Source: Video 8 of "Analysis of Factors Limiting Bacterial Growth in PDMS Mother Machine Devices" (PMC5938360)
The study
The authors grow E. coli in single file in narrow dead-end channels of a PDMS microfluidic chip (a "mother machine"), fed by flow in a main channel, and measure how channel width and length relate to cell size and doubling time.

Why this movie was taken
It belongs to the tests of long channels, here 100 µm long, with bovine serum albumin (BSA) in the medium to reduce sticking of cells to the walls; other movies show such channels without BSA. The strain is AJ5, carrying tagRFP-T in place of leuB, grown at 28°C in M9 with glucose and casamino acids. Single panel, phase contrast (grey) overlaid with cytoplasmic tagRFP-T fluorescence (red, marks cells). Only part of the channel is in view, about 30 µm judging from the scale bar; no label says which side is the dead end, and the width of this channel is not stated. The printed clock runs from 0 to 894 min. Scale bar 5 µm.

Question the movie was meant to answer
How do cells in a long channel with BSA grow, move and change in shape, if at all, over time?

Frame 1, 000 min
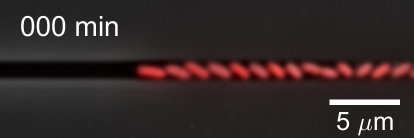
The system is a single file of E. coli growing in a dead-end channel, where nutrients arrive mainly by diffusion from the flowing main channel and each cell's elongation pushes its neighbours. In mother machines generally, the closed end retains an old cell lineage while surplus progeny are pushed out of the mouth. In a channel 100 µm long, cells nearer the mouth can consume glucose and amino acids before these reach the depths, and friction against the walls can resist the column's movement. BSA is there to reduce sticking, so the test is whether the cells can grow, slide and keep their rod shape.

At the start, about fifteen short rods, each roughly 1.4–2 µm long, fill part of the channel and leave the rest empty. Most lie obliquely, so the channel is wider than a cell and the file is not yet tightly constrained. Their small size probably reflects slow growth at 28°C in minimal medium, though one frame cannot show growth rate. All carry cytoplasmic tagRFP-T, with modest differences in brightness that may reflect protein content or focus. One end-to-end pair could be recently divided sisters or simply touching neighbours. Whether the empty stretch leads to the dead end or the mouth cannot yet be told.

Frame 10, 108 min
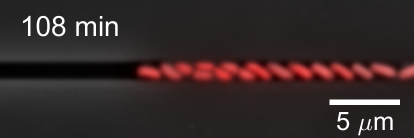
The cells are growing and dividing, and their expansion drives the file in one direction. The cell bordering the empty stretch holds its place, while displacement increases along the file: a neighbour about 16 µm away slides roughly 3 µm, and cells beyond it leave view. This gradient indicates growth along the column rather than bulk drift, and it shows that wall friction is not blocking movement here.

Division is confined to the inner end. The border cell constricts and separates within about the first hour, and the next three rods each divide by about 96 min, whereas the tilted rods farther out mostly lengthen by about a quarter without dividing. Because each mother lies across the channel, its inner daughter is left at one wall and its outer daughter at the other, beside the inner daughter of the next cell. Side-by-side partners are therefore mostly not sisters, and this pairing lets spare width absorb some growth. Slim rod shapes persist.

The dark channel continues with unchanged width beyond the border cell, so nothing visible stops it. Trapped fluid that cannot easily leak past the column, or light wall contact, could hold it; the outward path probably leads toward the mouth.

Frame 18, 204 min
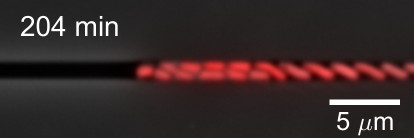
The cells keep growing, but near the inner end their new biomass goes into doubling up rather than pushing the file outward, and growth is slowing. The border cell elongates and pinches at about 156–168 min, roughly 110 min after its first division. By 204 min a short, rounded cell remains at the end with its apparent sister beside it. The adjoining progeny, born at opposite walls from tilted mothers, straighten into two rows, and this stretch roughly doubles to about 8 µm as more newborns join it. After about 156 min the rows lengthen by only about 6% in 48 min.

Farther out, six tilted cells keep their order and lengthen by only about 17–30% in 96 min without visibly dividing. Their displacement rises from about 1 to 2.3 µm along the file, again the signature of growth pushing from behind. Cells at the free inner end thus grow faster than those packed farther along; pressure from neighbours or uneven nutrient supply could explain this, and neither is measured here. The cells remain slim, with no filamentation. The end barely moves, shifting only about 0.1 µm toward the empty stretch.

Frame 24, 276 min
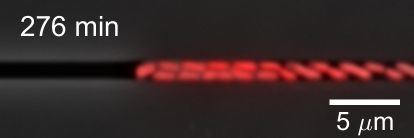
Growth in the packed rows nearly stalls. Most paired cells lengthen by only about 3–10% in 72 min, and five cells in one row together span just 4% more than before. The tilted cells therefore shift outward by only about 0.4 to 1 µm, roughly half their earlier rate, with displacement still increasing away from the inner end.

Division nevertheless continues in cells that had already elongated. One tilted rod narrows at midcell by about 252 min and resolves into two short daughters by 276 min, almost end to end, so cells here can divide without forming a double row. A rod at the outer edge of the two-row block also separates, and a long cell within the rows becomes constricted at its middle from about 264 min.

The border cell, free on one side, still regrows from a short, rounded form into an oblique rod. Packing rather than position along the channel therefore fits the slowdown better: in other confined cells, growth-induced pressure slows growth, in bacteria as well [PMC11809470]. Poor nutrient exchange through a tightly packed column remains possible. No cell has become filamentous.

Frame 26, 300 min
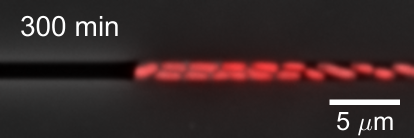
The file is sliding outward again, and much faster, as growth resumes. Cells near the inner end shift only about 0.3 µm in 24 min, those at the outer edge of the paired block about 1.7 µm, and the tilted cells beyond it about 2–3.5 µm, carrying the recently divided sisters out of view. This gradient still fits growth pushing from behind.

Elongation has restarted almost everywhere: the border rod and the inner paired cells, which had barely changed, lengthen by roughly 10–30%, and their block extends by roughly a fifth while keeping its two-row order. A long tilted rod extends markedly without visibly dividing, while its outer neighbour divides by 288 min.

Most of the movement comes after 288 min, when small gaps open between paired cells and the tilted cells overlap less. Growth alone would not open gaps, so a crowded column probably loosened as resistance farther out eased. Faster growth at the same moment suggests that crowding had been restraining these cells, either by pressure or by blocking fresh medium; which came first cannot be told at 12 min steps. The border cell now also pushes slightly, about 0.1 µm, into the empty stretch. The cells remain slim rods.

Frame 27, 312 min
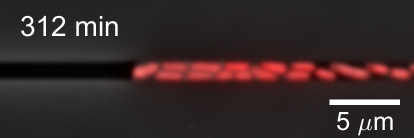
The file keeps sliding outward at a pace growth could largely explain, after the faster burst that followed 288 min. In 12 min the outer edge of the paired block moves about 0.7 µm and the cells beyond it about 1.1 µm, while the border cell, as it lengthens, pushes its inner pole about 0.1 µm the other way into the empty stretch. The roughly 18 µm of visible file lengthens by about 6%, equivalent to a doubling in a little over 2 h. This is only a rough figure, because changes in spacing also count, but it needs no further sudden release of pressure.

The long tilted rod makes part of this push itself: its outer pole advances farther than its inner pole, without a clear septum, and its outer neighbours are carried along. In the paired block, the cell in the middle of a row that was already constricted now resolves into two short cells, completing its division. Small gaps persist in the block, so the column remains looser and resistance farther out is probably still low.

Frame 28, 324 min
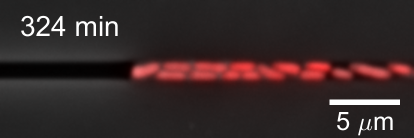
The file keeps sliding outward, and about a third of this interval's push seems to come from one loosening spot within the paired block rather than from even elongation. In 12 min the border cell stays at the inner end and the first pairs creep only about 0.2–0.4 µm, but the pairs just beyond mid-block move about 0.9–1 µm and the farthest trackable tilted rod about 1.4 µm, while another leaves view. At that step, cells that lay in two close rows now sit more obliquely and staggered, probably because growing neighbours wedge them lengthwise as they are released from side-by-side packing. Length once absorbed by pairing is thus returned to the column, so the roughly 8% stretching of the file overstates growth.

The outermost pair and the short tilted rod beyond it barely change length, so they are mainly being carried. Nearer the inner end, the paired cells keep elongating, and one in the second pair now narrows at midcell. The long rod still shows no clear division. The cells stay slim, and nothing suggests sticking.

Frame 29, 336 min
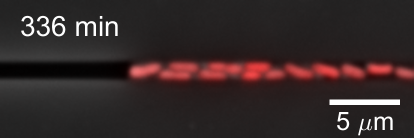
The file surges outward by unpacking rather than by growth alone: the visible stretch between the border cell and the short dim tilted rod lengthens by about 30% in 12 min, far beyond the roughly 2 h doubling estimated earlier. Matching cells by order and brightness, the first pair moves only about 0.2–0.5 µm, the third pair about 1 µm, the oblique cells beyond it about 2–2.7 µm, and the short dim rod about 4.4 µm. The border cell's inner pole moves the other way, about 0.15 µm into the empty stretch. The long rod and the cell beyond it have probably left view, so its division remains unresolved. The narrowed cell in the second pair now appears as two.

The biggest step is in the outermost pair, whose cells slide apart from side by side to nearly end to end, adding about 1.6 µm. Resistance farther out probably dropped, letting crowded cells slip into single file. Nearer the inner end, the two rows persist, so loosening is spreading inward from the mouth side. Such slipping suggests little wall sticking, as expected with BSA, though this movie has no BSA-free comparison.

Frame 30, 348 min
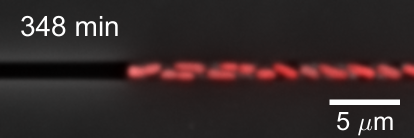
The next pair inward now unpacks, so the loosening is spreading toward the inner end as proposed. Matching cells by order, this pair lies side by side at 336 min. By 348 min its outer cell has slid about 2 µm and its partner only about 1 µm, leaving them nearly end to end with the outer one tilted.

That step supplies about 1 µm of the roughly 2.5 µm advance shared by all the tilted rods beyond. These rods move almost as a unit with little lengthening, so they are mostly carried, and their easy sliding again suggests weak wall resistance.

The rest of the push comes from nearer the border cell, where displacement rises from about 0.3 to 0.9 µm. Growth contributes, but the remaining pairs also become more staggered, so some of this is probably shear between cells that have not yet separated. The border cell itself lengthens and waists, its inner pole reaching about 0.7 µm farther into the empty stretch than at the start. One cell of the innermost pair now appears as two short cells, probably a division. All remain slim, short rods.

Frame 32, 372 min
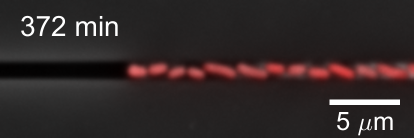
The unpacking front now reaches the innermost double row, leaving the whole visible column in single file. By 360 min the outer pair unpacks: its leading cell slides about 1.5 µm, its long partner only about 0.6 µm. By 372 min a long, gently curved rod advances about 1.7 µm past two short cells that creep only about 0.4 µm, ending just beyond them.

These steps supply about 2.2 µm of the roughly 4 µm advance farther out. The remainder corresponds to about 13% extension in 24 min, near the earlier 2 h doubling estimate, so steady growth plus released packing can explain the motion. With no paired stretches left in view, further outward movement should reflect growth more directly.

The border rod now resolves into two separate cells, a division completed by about 360 min, and the two short cells part and tilt in opposite directions, as freed sisters could. The inner daughter stays at the inner end and stops pushing into the empty stretch; no cell is filamentous.

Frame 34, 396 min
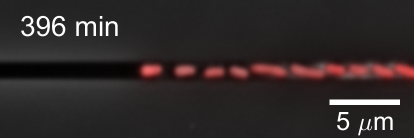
The cells are now being carried outward by more than their own growth, because the column is coming apart from its inner end. The inner daughter reverses: after its lineage had crept about 0.7 µm into the empty stretch, it moves outward about 0.5 µm in each 12 min step, while the gap to its probable sister widens to about 0.9 µm. The next cells also lose contact. A rod nine places along advances about 4.6 µm in 24 min, of which cell elongation supplies only about a quarter; opening gaps and the border cell's shift supply the rest. This corrects my expectation that single-file motion would reflect growth more directly.

Cells that no longer touch cannot push one another. Fluid probably moves them, perhaps drawn in by suction behind the advancing column or seeping past the loosened cells; simple diffusion fits less well with such steady, one-way motion. The place the border cell held earlier is ordinary open channel, so no wall had stopped it there.

Most rods still lengthen by roughly 10%, so growth continues. Their tilts and order largely persist, and the border cell's release suggests it was not firmly stuck.

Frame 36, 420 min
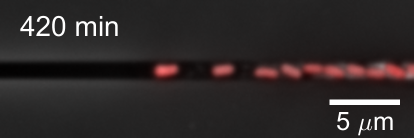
Fluid, more than growth, still seems to carry the cells outward. Over 24 min the border cell creeps about 1 µm, its probable sister 2.7 µm and the third cell 3.7 µm, widening the first gap from 0.9 to 2.4 µm. Rods farther out advance only slightly more, about 4 µm, so most of the motion arises across the two innermost gaps, where cells do not touch. The third cell then nearly catches the fourth. A cell drawn along only by suction should not outpace the column ahead, so this modestly favours flow from behind, though its source is unseen. Why the border cell lags is also unclear; wall drag or weaker local flow could explain it.

Growth continues meanwhile. The two long rods lengthen by roughly 14%, pinch at midcell by 408 min and by 420 min appear as two short daughters each, the inner pair more clearly separated. The border cell elongates by a similar amount, so nothing in view suggests starvation toward the closed end. Rod shape persists.

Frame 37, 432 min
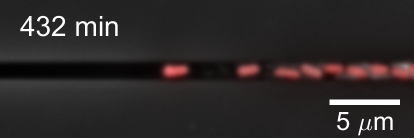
Fluid still appears to carry the separated inner cells outward, but not all at one speed. In 12 min the border cell creeps about 0.7 µm while its probable sister moves about 1.8 µm, widening their gap from 2.4 to 3.4 µm. The sister outpaces the third cell, which moves about 1.4 µm, so their gap closes from 1.4 to 1 µm without contact.

This still fits flow from behind, but my argument against suction was too strong: mid-channel fluid can run faster than the average, so a free cell could gain on a leaky column. The sister keeps its tilt and neither cell wanders back, though freely suspended cells this small should diffuse several micrometres in this time. Close or weak wall contact probably holds them, more strongly for the border cell.

Farther out, movement rises slightly to about 1.6–1.8 µm, consistent with modest growth in the column. The border cell lengthens a little; no new division is clear.

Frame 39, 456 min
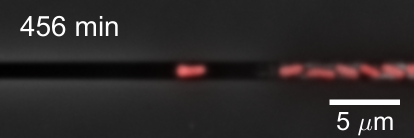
The sister cell is rejoining the column, while the border cell is left increasingly alone. Over 24 min the sister advances about 3.1 µm and the third cell about 2.4 µm, shrinking their gap from 1.1 to 0.2 µm; the border cell moves only 1.1 µm, so the gap ahead of it widens to about 5 µm. Faint material without tagRFP-T, behind the sister, also travels outward, about 3.5 µm. It may be debris or protein aggregate, and because it cannot grow, it acts as a rough tracer supporting fluid transport. Flow from behind and suction remain indistinguishable.

The column slows from about 1.4 µm to 1.1 µm per 12 min, yet the border cell keeps its pace of about 0.55 µm, so it probably drags against the wall or sits in slower fluid.

Isolation has not stopped growth: the border cell lengthens by about 13%, consistent with the earlier 2 h doubling estimate, and a faint midcell waist suggests approaching division. The third cell lengthens similarly.

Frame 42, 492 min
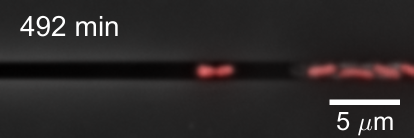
The column has slowed nearly to the border cell's pace, so the gap behind the column stops widening. In each of the last two 12 min steps the border cell moves about 0.54 µm and its sister about 0.65 µm, and the border cell's own elongation takes up the difference, holding the gap near 5.2 µm. This weakens my suggestion that the border cell dragged unusually on the wall; a slow shared flow carrying both cells would fit, though its source remains unseen.

Among the column's inner cells, growth now explains the stretching. Displacement rises to about 0.85 µm per step by the fourth cell, while these rods lengthen 16–19% over 36 min and the small sister-to-third gap stays constant.

The isolated border cell grows from about 2.1 to 2.6 µm, and its waist deepens until tagRFP-T dips at midcell by 492 min. It is probably completing septation, although separation is not yet clear. It therefore divides without neighbours pressing on it, with no sign of starvation or filamentation.

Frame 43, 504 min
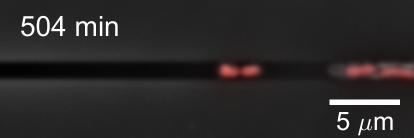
The whole column surges outward again, and the isolated border cell goes with it, so a shared pull or flow must be acting across a gap where the cells cannot push each other. In 12 min the sister advances about 2.7 µm and the border cell about 1.7 µm, three to four times their previous steps. Non-fluorescent material behind the sister moves about 2.6 µm, and the sister barely lengthens, so growth of these inner cells cannot account for the jump. Resistance farther out probably eased, letting the column slide and draw fluid after it, though a pulse of flow from behind would look similar. The border cell lags again, widening the gap from 5.2 to about 6 µm, so wall drag remains plausible after all.

Meanwhile the border cell's septation advances: its tagRFP-T dip deepens, and its halves now tilt at different angles, as nearly separated daughters can. They still touch, so final separation is unproven. Together they span about 2.9 µm, partly through growth.

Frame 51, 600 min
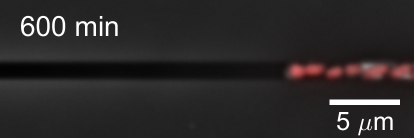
The isolated cell completes division, and its daughters cross the gap to rejoin the column. By 516 min they have moved about 2.9 µm while the column moves only 0.5 µm; by 540 min the outer daughter reaches the non-fluorescent material that still separates it from the old sister. The pair's joint advance fits fluid carrying loosely held cells, perhaps leaking past the column, though intermittent swimming or sliding cannot be excluded. It also argues against lasting wall drag on this cell, as I proposed earlier.

Outward movement then stalls and reverses. From 564 to 600 min the innermost pole retreats about 0.8 µm toward the empty end, but the cells beyond the material retreat only about 0.3 µm. Growth is probably now pushing inward because the column ahead resists and the vacant channel does not.

The two daughters' combined length rises from about 3 to 5 µm in 96 min, again roughly a 2 h doubling. The outer one appears as two short cells and the inner one is deeply waisted, so growth and division continue.

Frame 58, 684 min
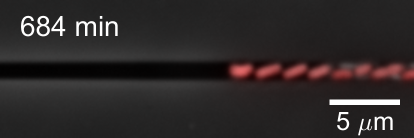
The file now grows back toward the empty end, as the reversal suggested. Over 84 min the innermost pole retreats about 4.3 µm, the fourth cell about 2.3 µm and rods beyond the non-fluorescent material about 1.1 µm. This gradient fits growth pushing against greater resistance farther out. Fluid displaced from the vacant channel must escape, probably past these loosely fitting cells or through the far end.

The retreat slows from about 0.8 to 0.3 µm per 12 min. Cells near the material largely stop retreating after 648 min, so later inward motion comes mostly from the four innermost cells, whose growth can now push both ways. Their combined span rises from about 5 to 7.2 µm, roughly a 2.5 h doubling, although spacing and increasing tilt blur the estimate.

The deeply waisted cell separates by 624 min: its outer daughter lengthens into a tilted rod, while the inner stays short and broad, with a late notch that may be early constriction or overlap. A rod beside the material also probably divides. None is filamentous.

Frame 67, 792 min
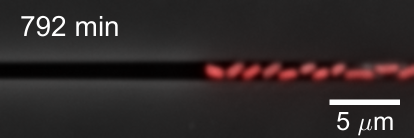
The four innermost rods, all probably granddaughters of the once isolated border cell, divide almost together and now push both ways. By 744 min three are waisted or partly separated; all four resolve into short daughter pairs by 768 min, about 2–2.7 h after their own births. This agrees with the earlier doubling estimates, and such synchrony is expected of close kin sharing one environment. The end cell's notch therefore was an early constriction.

Over 108 min the innermost pole retreats about 1.7 µm, the boundary between the second and third family members stays nearly fixed, and the fourth's outer edge advances about 1 µm. The cell beside the non-fluorescent material is carried outward too, so resistance toward the mouth has probably eased.

The family's span grows from about 7.2 to 9.9 µm, mostly before 756 min. Separating daughters tilt more steeply, so spare width probably absorbs some later growth, though slower growth is possible. All stay short rods.

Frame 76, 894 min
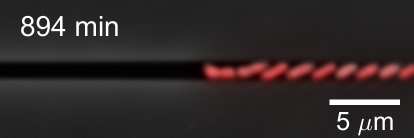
The family of eight innermost cells now grows outward only, so resistance toward the mouth is probably lower than during the retreat. Over 102 min its inner pole stays put, while displacement rises from about 1.2 µm at the second cell to 3.5 µm at the eighth, again the signature of growth along the file.

Until 816 min the family barely lengthens: staggered newborns swing into a common tilt, so spare channel width absorbs their growth. The span then increases, from about 10 to 13.7 µm overall. About 1 µm of that comes after 888 min, when overlaps shrink and small gaps open, too quick for growth; the column probably slipped as it did earlier.

The end cell lengthens from about 1.5 to 2.2 µm, a doubling in roughly 3 h. The eight cells' summed length rises by only about 30% by 888 min, a doubling in roughly 3.5–4 h, so growth does seem to have slowed somewhat as the cells packed together again. The end cell and its neighbour now appear waisted, probably approaching division. The long rod beside the non-fluorescent material probably divides by 864 min. After 15 h, the cells remain short rods, growing and sliding without filamentation.

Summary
The E. coli grow and divide in a channel wide enough for oblique or paired packing, so their elongation either pushes the file or fills spare width. Until about 276 min the innermost cell nearly holds its place while displacement rises along the file, as growth from behind predicts. From about 108 min daughters of tilted cells line up in two rows near that cell, and by 204–276 min elongation there nearly stalls. After 276 min growth resumes, the innermost cell creeps about 0.6 µm into the empty side, and from 324 to 372 min the pairs unpack into single file as the column surges outward.

By 396 min the inner cells lose contact yet travel outward, so growth cannot be the only driver; fluid movement is likely. One isolated cell lengthens, divides by 516 min, and its daughters rejoin the column by 540 min. From 564 to 684 min its descendants grow back toward the empty side, then push both ways, and after 792 min outward only. The vacated channel shows no boundary or narrowing where the innermost cell first sat, so trapped fluid or a temporary hold is likelier than a wall. The mouth's direction is inferred.

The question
This movie answers partly. The cells remain short rods without filamentation for 15 h, but their growth is uneven. Tilted cells away from the inner end take more than 4 h to divide at first, paired cells lengthen by only about 5% between 228 and 276 min, freed or isolated cells double in about 2–2.5 h, and the last family slows to about 3.5–4 h as it packs again. Batch culture in this medium doubles in about 72 min, according to the paper's supplement. Packing, rather than rod shape, changes: oblique at 0 min, double rows at 276 min, separated at 396 min, and oblique single file at 894 min. Movement is intermittent and partly reversible; the isolated cell at 492 min, which later moves freely, argues against lasting adhesion. In the companion long channels without BSA, files also jam and abruptly release, but lie nearly motionless for hours in between. That is consistent with easier sliding under BSA, though the channels are not matched. Dependence on depth cannot be judged, because only about 30 µm is visible and neither channel end is identified.

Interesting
Growth and packing change together. Elongation nearly stops in the double rows (228–276 min) and recovers to roughly a 2–3 h doubling as the rows loosen (276–324 min), while the border cell, free on one side, keeps growing. The tagRFP-T signal per cell also rises slightly during the jam, falls by about 40% by 504 min and climbs again as the last family packs, as expected if faster growth dilutes it, although overlap and focus contribute. Growth-induced pressure is known to slow growth in bacteria and other cells [PMC11809470], but blocked nutrient exchange fits equally well. I am confident of the slowdown, less so of the cause. A pressure sensor in the channel wall, or a diffusible dye showing medium exchange, would separate these.

Paired cells unpack stepwise toward the inner end (324–372 min), faster than growth allows. The column may store growth as side-by-side packing and release it when resistance falls. Filming whole channels of several widths, with single-cell tracking, would test it.

Cells without neighbours move outward (396–540 min), along with non-fluorescent material. This could mean leakage past a loose column or suction behind it; intermittent motility remains possible. Transport without contact is clear, its mechanism uncertain. Tracer beads and a non-motile mutant would separate these explanations.

The isolated cell doubles in about 2 h, and its four granddaughters divide nearly together by 768 min, so growth does not need contact, and shared ancestry and environment may preserve timing. Confidence is moderate, from one lineage. Tracking many lineages would test synchrony against unrelated neighbours at the same depth.

